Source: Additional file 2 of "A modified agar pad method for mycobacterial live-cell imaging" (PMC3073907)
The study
The authors set up a way to film live mycobacteria for long periods. Bacteria are left as a thin film on the cover slip of a glass-bottomed dish, covered with 0.6% agar made with growth medium, and viewed from below with an inverted microscope at 37°C.

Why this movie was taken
It applies the method to a slow-growing species, Mycobacterium bovis BCG Pasteur, taken from a mid-log culture. No drug or dye is mentioned for this movie. It is a single-panel, greyscale brightfield view with no fluorescent marker. At each time point a stack was taken around an autofocus plane and one in-focus image was picked by hand. The printed clock (apparently h:min:s) runs from 00:04:40 to 66:35:20. The caption says one image every hour over 68 h, but 134 frames on this clock would average about 30 min apart. The scale mark at lower right has no printed value; the paper's still images from this experiment have 5 µm bars, but whether the mark matches is unsure.

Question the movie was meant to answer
What do BCG cells do under the agar pad over nearly three days, in number, size, shape and position?

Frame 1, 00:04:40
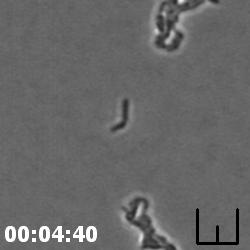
These are *Mycobacterium bovis* BCG, slow-growing, non-motile rods held in a thin film between glass and nutrient agar at 37°C. In other work, mycobacteria lengthen by adding wall near their poles, guided by the scaffold protein Wag31 (DivIVA), rather than along their sides. They then divide at a septum, and the daughters often snap into a V while still joined by outer wall. BCG typically doubles in roughly a day, so 67 hours should allow only about three generations. The movie tests whether cells keep growing under the pad, and where the daughters go when they can move only by being pushed.

At the start, one isolated founder lies between two clumps. It is sharply bent, with a longer and a shorter arm, so it could be two sisters after a snapping division or one bent cell; no septum is resolved to decide. If the scale mark is 5 µm, the arms are roughly 3 and 2 µm long, which would suit two short cells. In the clumps, rods adhere side by side and curve into loops around cell-free gaps, probably because their waxy, mycolic-acid-rich envelopes stick together; this clumping was already present when filming began. A single frame cannot yet show growth, so the isolated founder gives the clearest baseline for it.

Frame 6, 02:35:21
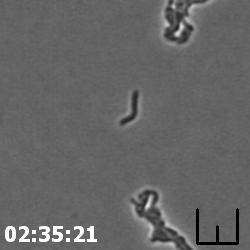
The bacteria appear to be starting slow growth, with no division yet. The isolated founder lengthens by a few percent over two and a half hours, mostly as small gains from one time point to the next. Part of its greater end-to-end reach could come from its bend opening slightly, and the gain is close to what focus can alter, so growth is likely but not secure. A one-day doubling time predicts only about 7% elongation, so a barely detectable change does not imply that the cells are stalled. Any new wall was probably added near the poles, but the frames cannot locate it.

The bend now looks smoother and still shows no septum, which slightly favours one curved cell over two snapped sisters. The clumps keep their loops and gaps, so their cells remain stuck together without visible rearrangement. Founder and clumps shift together with their spacing kept: this is stage or agar drift, not motility.

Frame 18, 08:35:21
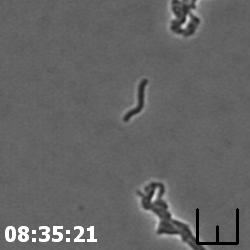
The isolated founder is now clearly growing: it has lengthened by roughly a fifth to a quarter in six hours while keeping about the same width. The gain builds gradually across the interval, mostly after the first hour or two, and far exceeds any contribution from its bend opening. This rate would double its length in about 20 hours, near the one-day expectation, so the pad supports growth.

The old elbow serves as a landmark: the cell extends on both sides of it, and each end now curves gently, giving a shallow S. That fits wall insertion near both poles, with the tips probably deflected by agar or sticking to glass, but two joined sisters each elongating would look similar. No septum or separation is visible.

The clumps keep their loops, gaps and projecting rod, with little visible expansion. Their cells may be growing more slowly, or overlap may hide their elongation. The shared drift persists.

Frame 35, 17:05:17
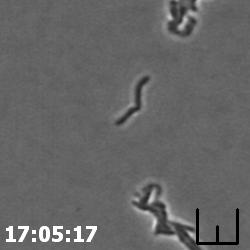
The founder keeps elongating, adding roughly another quarter of its length in 8.5 hours. Its length is now about 1.6 times the starting value, still near a one-day doubling time. Both arms lengthen with little change in width, the lower one proportionally more. Late in the interval their smooth junction sharpens into a kink with a small corner, which weakens my earlier lean toward one curved cell. A septum there, with the outer wall beginning to give, would explain this hinge, but no gap is resolved and a buckled single cell remains possible.

The lower clump is active too. A rod gradually splays from its bundle on one side. Beside the loop, a second tip lies in a slightly different focal plane: it already forms a small corner by 9–10.5 hours, is clear at 13.5 hours, fades half an hour later and returns at 14.5 hours. It flickers with focus, so it was not a sudden emergence. In comparable planes it advances only gradually, as elongation of a rod beneath the loop would predict, although slow sliding could add to it. The upper clump largely keeps its arrangement.

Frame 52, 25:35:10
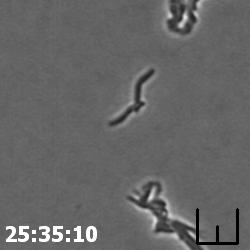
The founder now resolves into two cells whose facing ends grow past each other at the old elbow. By about 18.5 hours a pale neck separates the lower arm from the elbow in the sharpest view. The corner is a small knob by about 22 hours, protrudes by 24 hours, and is a crossing by 25.5 hours, with a short stub from each arm beyond the junction. This strongly favours a septum there and corrects my lean toward one curved cell. The division may predate filming, since the kink formed at the original elbow. The stubs suggest elongation at the septum-derived poles, with sliding probably carrying the blunt ends past one another. The outer tips also advance, by growth or by being pushed. Combined length, counting the stubs, is now rather more than double the start, so growth has not slowed.

In the lower clump, one rod projects farther and a small gap opens late in the bundle, probably as growing neighbours push apart. The upper clump's central gap lengthens, suggesting that its strands are moving apart too.

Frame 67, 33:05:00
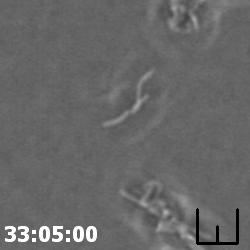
The two founder daughters keep elongating and now lie partly side by side. The lower cell's septum-derived end extends gradually past its sister and turns upward, while its opposite tip also advances outward, so this cell appears to gain about a third in length over 7.5 hours. Growth at both poles would explain this, although sliding could move either end. The upper cell's outer tip has stopped moving. Its inner end first showed as a stub on the lower cell's underside and probably continues as a small step that shifts along that side, so the upper cell may still be growing there; overlap keeps this uncertain.

The short crossing has become a longer, narrower overlap, probably because sticky envelopes align the cells as they push past each other. This may be how the clumps' parallel bundles form. No second septum is resolved.

In the lower clump, the projecting rod advances modestly and the loop persists. In the upper clump, a rod that formed one side of the ring springs free between 32 and 32.5 hours and now points outward as a straight arm. That is far faster than growth, so stored stress probably overcame adhesion or a joining wall. The contrast reversal within the final hour affects every cell at once and indicates defocus, not lysis.

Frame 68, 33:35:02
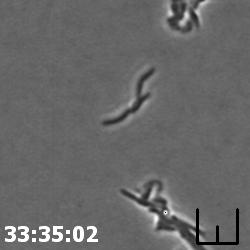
The bacteria show no resolvable growth or rearrangement in this half hour, when a one-day doubling time predicts only about 1–2% elongation. Refocusing restores every cell's dark, continuous outline with its position and width essentially unchanged, which supports the earlier reading of defocus rather than lysis.

The founder daughters remain pressed together. The septum-derived end of the lower cell is free beyond the crossing, and a small step at the far side of the overlap probably marks the upper cell's hidden inner end. If so, the sisters overlap by about 2 µm (taking the mark as 5 µm), and the upper cell has also extended or slid inward. A bend or new septum in the lower cell could look similar.

The lower clump keeps its projecting rod and its loop around a cell-free space, while its other rods run in a tight bundle, consistent with adhesion holding growing neighbours together. The tiny ringed spot there is probably light concentrated in a gap, not a new cell.

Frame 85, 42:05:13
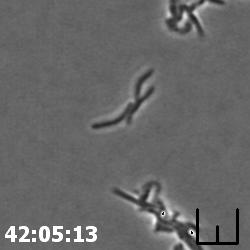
The founder lineage now appears to hold three cells, because the lower daughter has divided. The small step along it deepens into a notch by about 36 hours and by 38–39 hours has become a crossing, with a blunt end on each side. On one side the lower daughter's outer half now stops in a blunt shoulder, which creeps up along the overlap. On the other side a short stub lengthens downward. The shoulder is hard to explain without a new septum in the lower daughter. The stub may be the facing pole of its new sister, repeating the first division, or the upper cell's long-hidden inner end, which had been advancing along that same side; overlap does not show which. Either way the count is three. The outermost tip advances gradually too, while the upper cell's free arm hardly changes, so growth is uneven among the free poles.

Both clumps expand. A rod projects farther from the upper one, and in the lower one the old projecting rod lengthens, a new tip emerges from the bundle by 38–39 h, and the bundle thickens. Growing, adherent rods are probably pushing neighbours outward and over one another.

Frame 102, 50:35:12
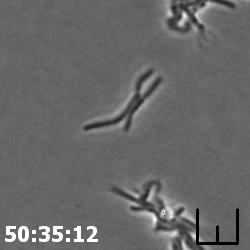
The three founder-lineage cells are elongating without another resolved division. The two free ends that extend beyond the overlap on opposite sides, the upward arm and the downward stub, advance steadily away from each other, and the span between them grows by about 40% in 8.5 hours, about as fast as a one-day doubling or somewhat faster. If both belong to one middle cell, it must have grown, not merely slid; if the stub is the upper cell's inner end, two cells are growing past each other. On the first reading, the older, first-septum pole advances more than the newest pole, as expected if new poles lag before fast growth, as measured in other mycobacteria (PMC6978421). The lower cell's outer tip extends too. Its blunt inner end merges into the line of the upper cell, probably by growing alongside its neighbours, and closes the crossing into an X. The upper cell's free tip still hardly moves; growth at its hidden end remains possible.

In the lower clump, two side rods lengthen from stubs and the bundle opens into separate strands, while the loop persists. The upper clump's downward rod loses its dark tip after about 45.5 hours and fades into faint paired lines, probably because the rod is lengthening and tilting out of focus. Two diverging tips are possible but not shown, so crowded cells may be starting to spread in depth.

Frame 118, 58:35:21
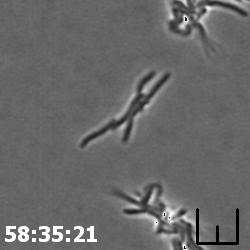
The founder lineage is dividing again and now probably holds at least four cells. At the lower cell's elbow, its outer arm swings by about 14° in a single step between 51:05 and 51:35 and then holds that angle, with only its far end curving further. A small step appears at the pivot by about 56–57 hours and grows into an offset by 58.5 hours, with one blunt end on each side. A pivot within half an hour, with no gain in length, cannot be elongation. It suggests that the joining wall gave way at a septum, as in mycobacterial snapping, and the offset ends that follow support this, although growth stress overcoming adhesion could also swing the arm.

The span between the two ends projecting from the overlap grows by nearly a third, still near one-day doubling. From about 56 hours, blunt shoulders appear on both sides of that overlap, so the middle cell may have divided too, unless a neighbour's hidden end is emerging. The upper cell's free tip remains static.

In both clumps rods keep lengthening outward. A focus change at 55.5 hours shows the upper clump's faint fork as one continuous dark rod, so its two lines are probably defocus fringes of a single tilted cell. The lower clump's old projecting rod likewise blurs at its tip but sharpens again at 55.5–56 hours, which suggests a tilt out of focus, not lysis.

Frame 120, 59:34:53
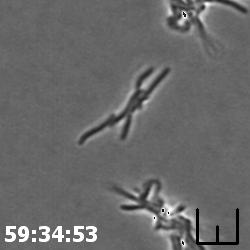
The founder lineage continues the division suspected at the lower cell's elbow, with only slight elongation in this hour, as a one-day doubling time (about 3% per hour) predicts. The step there sharpens into blunt ends offset on opposite sides of the junction. Two new septum-derived poles starting to slide past each other would explain this best, repeating what followed both earlier divisions and strengthening the septum reading over a simple swing of a sticky arm. No clear gap separates the cells, so the joining wall may still hold in part.

The outer tip and the short free arm beside it probably advance slightly, once shared drift is allowed for, but by little more than focus could produce. The shoulders on the overlapped middle cell persist, which makes them likely real cell ends, though not whether that cell has divided or a neighbour's end lies there.

Both clumps keep their loops and bundles, with at most slight outward extension of a side rod and of the faint diverging tips, so adhesion still holds their growing cells in place.

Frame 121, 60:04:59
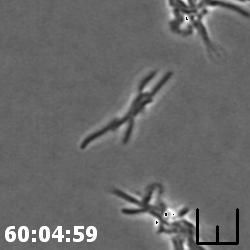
The cells do not measurably elongate in this half hour, when a one-day doubling time predicts only 1–2%. Founder lineage and clumps shift together, which is drift.

A slightly different focus now separates strands inside the founder overlap. The free arm of the middle cell appears to end bluntly on one side, while a neighbouring strand ends on the other, with a thin lighter gap between them. These offset ends resemble those left by earlier divisions, so the middle cell has more likely divided, giving perhaps five cells. A hidden end of the upper cell could still produce one of them. Because the ends sharpened so quickly, they were probably present already rather than newly made.

At the lower cell's elbow, the offset persists without a clear gap, so its new poles remain pressed together. In the lower clump, the projecting rod regains a dark, sharp outline along its length, supporting tilt or defocus over lysis.

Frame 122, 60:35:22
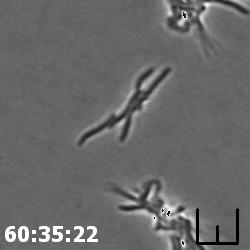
The cells show no elongation that can be separated from focus in this half hour, as a one-day doubling time predicts, and all of them share the drift. At the lower cell's elbow, the blunt shoulders on opposite sides stand out slightly better, the upper one continuing to lengthen, supporting a septum with two new poles pressed past each other; no clear gap separates them.

Inside the overlap, the corner and gap seen half an hour ago are blurred by a different focus. The same focus instead brings out a blunt end pointing down the bundle's outer side, in line with the middle cell's upward arm; it was already present an hour ago and is if anything a little longer. The two views show opposite ends of one offset, as at the earlier crossings, so a further division in the middle of the bundle, giving five cells, is more likely than not. Which cells own these ends stays unclear.

The lower clump's projecting rod blurs again and its tip splits into two faint lines, consistent with an intact rod tilted out of focus. The upper clump's similarly faint "two tips" could therefore be one tilted rod, not two cells.

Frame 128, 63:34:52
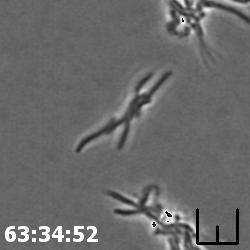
The founder lineage keeps growing at about the expected pace (one-day doubling predicts roughly 9% in three hours): the span between the upward and downward arms that cross the overlap rises by about 8%. Growth shows unevenly at the free ends. After drift is allowed for, the downward arm advances most, by about half a micrometre (taking the mark as 5 µm), while the lower cell's outer tip and the longer upward arm each gain about a quarter of a micrometre. Only the upper cell's free tip stays still. Pole-biased wall insertion would fit, although sliding could also contribute. The elbow's offset ends still lie against each other, with only a shallow notch between them.

Inside the overlap, the blunt end pointing down the bundle's outer side lengthens into a short stub, while a blunt corner stands out beside the base of the longer upward arm. The corner's sharpness varies with focus, but the stub's growth does not, so these are probably two new poles sliding past each other, as at the earlier crossings. Five cells is now the likely count, although overlap hides which cell divided.

The lower clump's projecting rod regains a sharp tip, arguing against lysis. Its neighbour advances slightly, and the upper clump's side rod extends beyond view. The upper clump's faint fork persists and is most simply one tilted rod.

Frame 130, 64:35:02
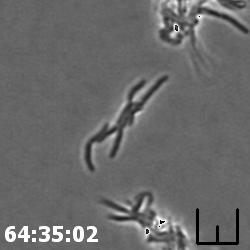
The outer part of the founder lineage's lowest cell has just snapped. Within the first half hour its outer arm, about 3.5 µm long (taking the mark as 5 µm), swings roughly 60° toward the lower clump. It then holds that angle. The hinge lies about 2 µm beyond the old elbow, near the middle of this outer cell: the part left behind, up to its blunt inner end, is also a little over 3 µm long.

Such a jump, with almost no gain in length, cannot be growth. It fits V-snapping: in other mycobacteria, an outer wall still bridging a finished septum cracks on one side and stored stress swings the daughters apart. A septum at mid-cell is where a division would put this hinge. The sisters would still be joined there, as no gap shows at the corner. A bent arm losing its grip on the glass could look similar, but would less readily leave so sharp a corner. At the same time the outer cell's inner end, until now lying against its neighbour at the elbow, stands clear of it with a light gap between. The lineage is then probably six cells.

The new hinge resembles the founder's first bend, supporting snapped sisters there. It comes about 12.5 hours after the elbow pivoted, roughly half a doubling time, so that septum may have formed well before its pivot.

The clumps mostly drift and change focus.

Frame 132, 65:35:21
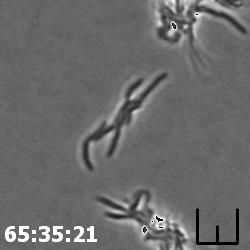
The snapped arm holds its new angle through this hour, so the swing was one abrupt step followed by rest: any further turn is only a few degrees, within measurement error. That fits a joining wall that cracked once and released its stored stress, leaving the sisters hinged by what remains. No gap opens at the corner, so they have not separated, and adhesion to glass or agar may also help hold the arm in place. At the old elbow, by contrast, the freed inner end stays clear of its neighbour.

Growth continues at a barely detectable pace. After drift is allowed for, the growing free tips advance by only about 0.1–0.25 µm (taking the mark as 5 µm), about what one-day doubling predicts and close to what focus can alter; the upper cell's tip stays still. In the overlap, the downward stub and the opposite corner persist through changes of focus, so they are probably true poles and six cells remains the likely count, though their owners are hidden.

The upper clump's side rod reaches slightly farther outward. The lower clump's projecting rod is now sharper along its length, again supporting an intact rod with changing focus. Both clumps otherwise keep their loops and bundles.

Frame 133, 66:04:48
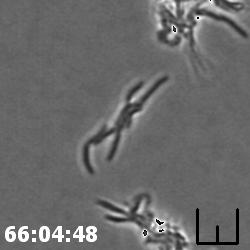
The bacteria do not measurably grow or rearrange in this half hour, when a one-day doubling predicts only 1–2% elongation, under 0.1 µm for the snapped arm (taking the mark as 5 µm). Founder lineage and clumps shift together with their spacing kept to within about that amount, so this is drift.

The snapped arm keeps its length and angle to within a few degrees, and its corner stays closed. Two hours or more after the swing, the hinge shows no further give, which suggests that the released stress is spent and that residual wall, adhesion or both hold the sisters together.

In the founder overlap, the blunt corner at the base of the longer upward arm stands out again, with a thin lighter line beside the neighbouring strand, and the downward stub still projects on the outer side. Both recur as focus varies, so they are probably real cell ends, but not which cell owns them; six cells remains the likely count. The clumps keep their rods, loops and faint fork.

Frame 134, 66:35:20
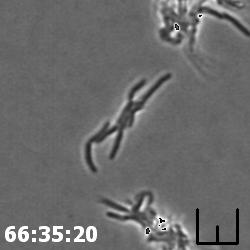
The bacteria show no measurable growth or new division in this last half hour; every free tip moves with the shared drift. The snapped arm keeps its angle and closed corner, so the sisters remain joined.

Sharp focus shows the light gap at the elbow well, with the outer cell's inner end standing free beside its neighbour, which supports two separate cells there. In the middle overlap, the downward stub and the corner opposite it mark two more probable poles, though their owners stay hidden. The upper clump's downward rod now ends darkly while its faint fork changes with focus, so the fork remains poor evidence for two cells.

Over the whole movie, the founder lineage's summed length rises very roughly six- to eightfold, or two and a half to three doublings, while two probable founder cells become probably six. The cells are therefore likely somewhat longer on average than at the start, unless further septa are hidden. Without motility, adhesive daughters stayed together as a crossed, partly snapped bundle, probably an early version of the clumps.

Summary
BCG rods kept growing under the agar for 66.5 h. In other mycobacteria, Wag31 guides wall insertion near the poles, so daughters elongate end to end and can move only by being pushed. The isolated founder, probably two joined sisters, was over a quarter longer by 8.5 h and rather more than double by 25.5 h, with little change in width. Its facing ends then grew past each other at the elbow and, by 33 h, lay side by side. The lower daughter probably divided by 38–39 h, producing a second crossing. At the lower elbow, the outer arm pivoted about 14° between 51:05 and 51:35, and offset ends grew there by 58.5 h; another pair of ends emerged in the overlap from about 56–58 h. Between 63:35 and 64:05 the outermost arm swung about 60°, then held, which fits V-snapping. Summed lineage length rose roughly six- to eightfold, implying a mean doubling time of about 22–26 h. The clumps pushed rods outward, one springing free at about 32 h, but kept much of their original arrangement, probably through envelope adhesion. No lysis was evident.

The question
Partly answered. Growth is clear: compare 00:04:40, 25:35:10 and 66:35:20. Width stays about constant, while shape changes from one bent rod to a crossed bundle with a sharply angled arm. Position is also clear: sisters stay in contact, sliding or pivoting against each other, while movement shared with the clumps is drift. Number is less certain. Two probable founder cells become probably six, counted from four successive pairs of new ends or hinges, but no septum is resolved and overlap hides which cell owns each end. Individual cell sizes and clump counts are therefore unreliable. Micrometre lengths depend on an unlabelled mark, although the paper's companion M. smegmatis movie labels a bar of nearly the same length as 5 µm. One isolated lineage cannot establish typical behaviour.

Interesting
1. Two joints gave way abruptly, by about 14° and 60°, whereas the first two pairs of ends slid past each other without a resolved swing. Perhaps the outer wall gives way differently between divisions, or glass adhesion decides the outcome. The swings are certain; snapping is likely. Film every minute with a membrane or septum dye, varying adhesion.

2. The upper cell's free tip stayed still from about 25 to 66 h, although the other tips advanced. This pole may have stopped growing while the cell extended at its hidden inner end, which may be the stub that emerged at 38 h, or an undetected division may have left a slow-growing short cell. The static tip is secure; the cause is not. Pulse-label new wall with fluorescent D-amino acids and track Wag31-GFP.

3. The outer cell's mid-cell hinge opened only about 12.5 h after the elbow behind it pivoted, about half a doubling time. M. tuberculosis divides about every 16 h on average in other work (PMC6978421), so either this cell cycled fast or the elbow's septum was complete long before it gave way, leaving joined compartments in one apparent rod. Moderately uncertain, since a sticky arm could bend. Use FtsZ and membrane reporters to time septation against separation.

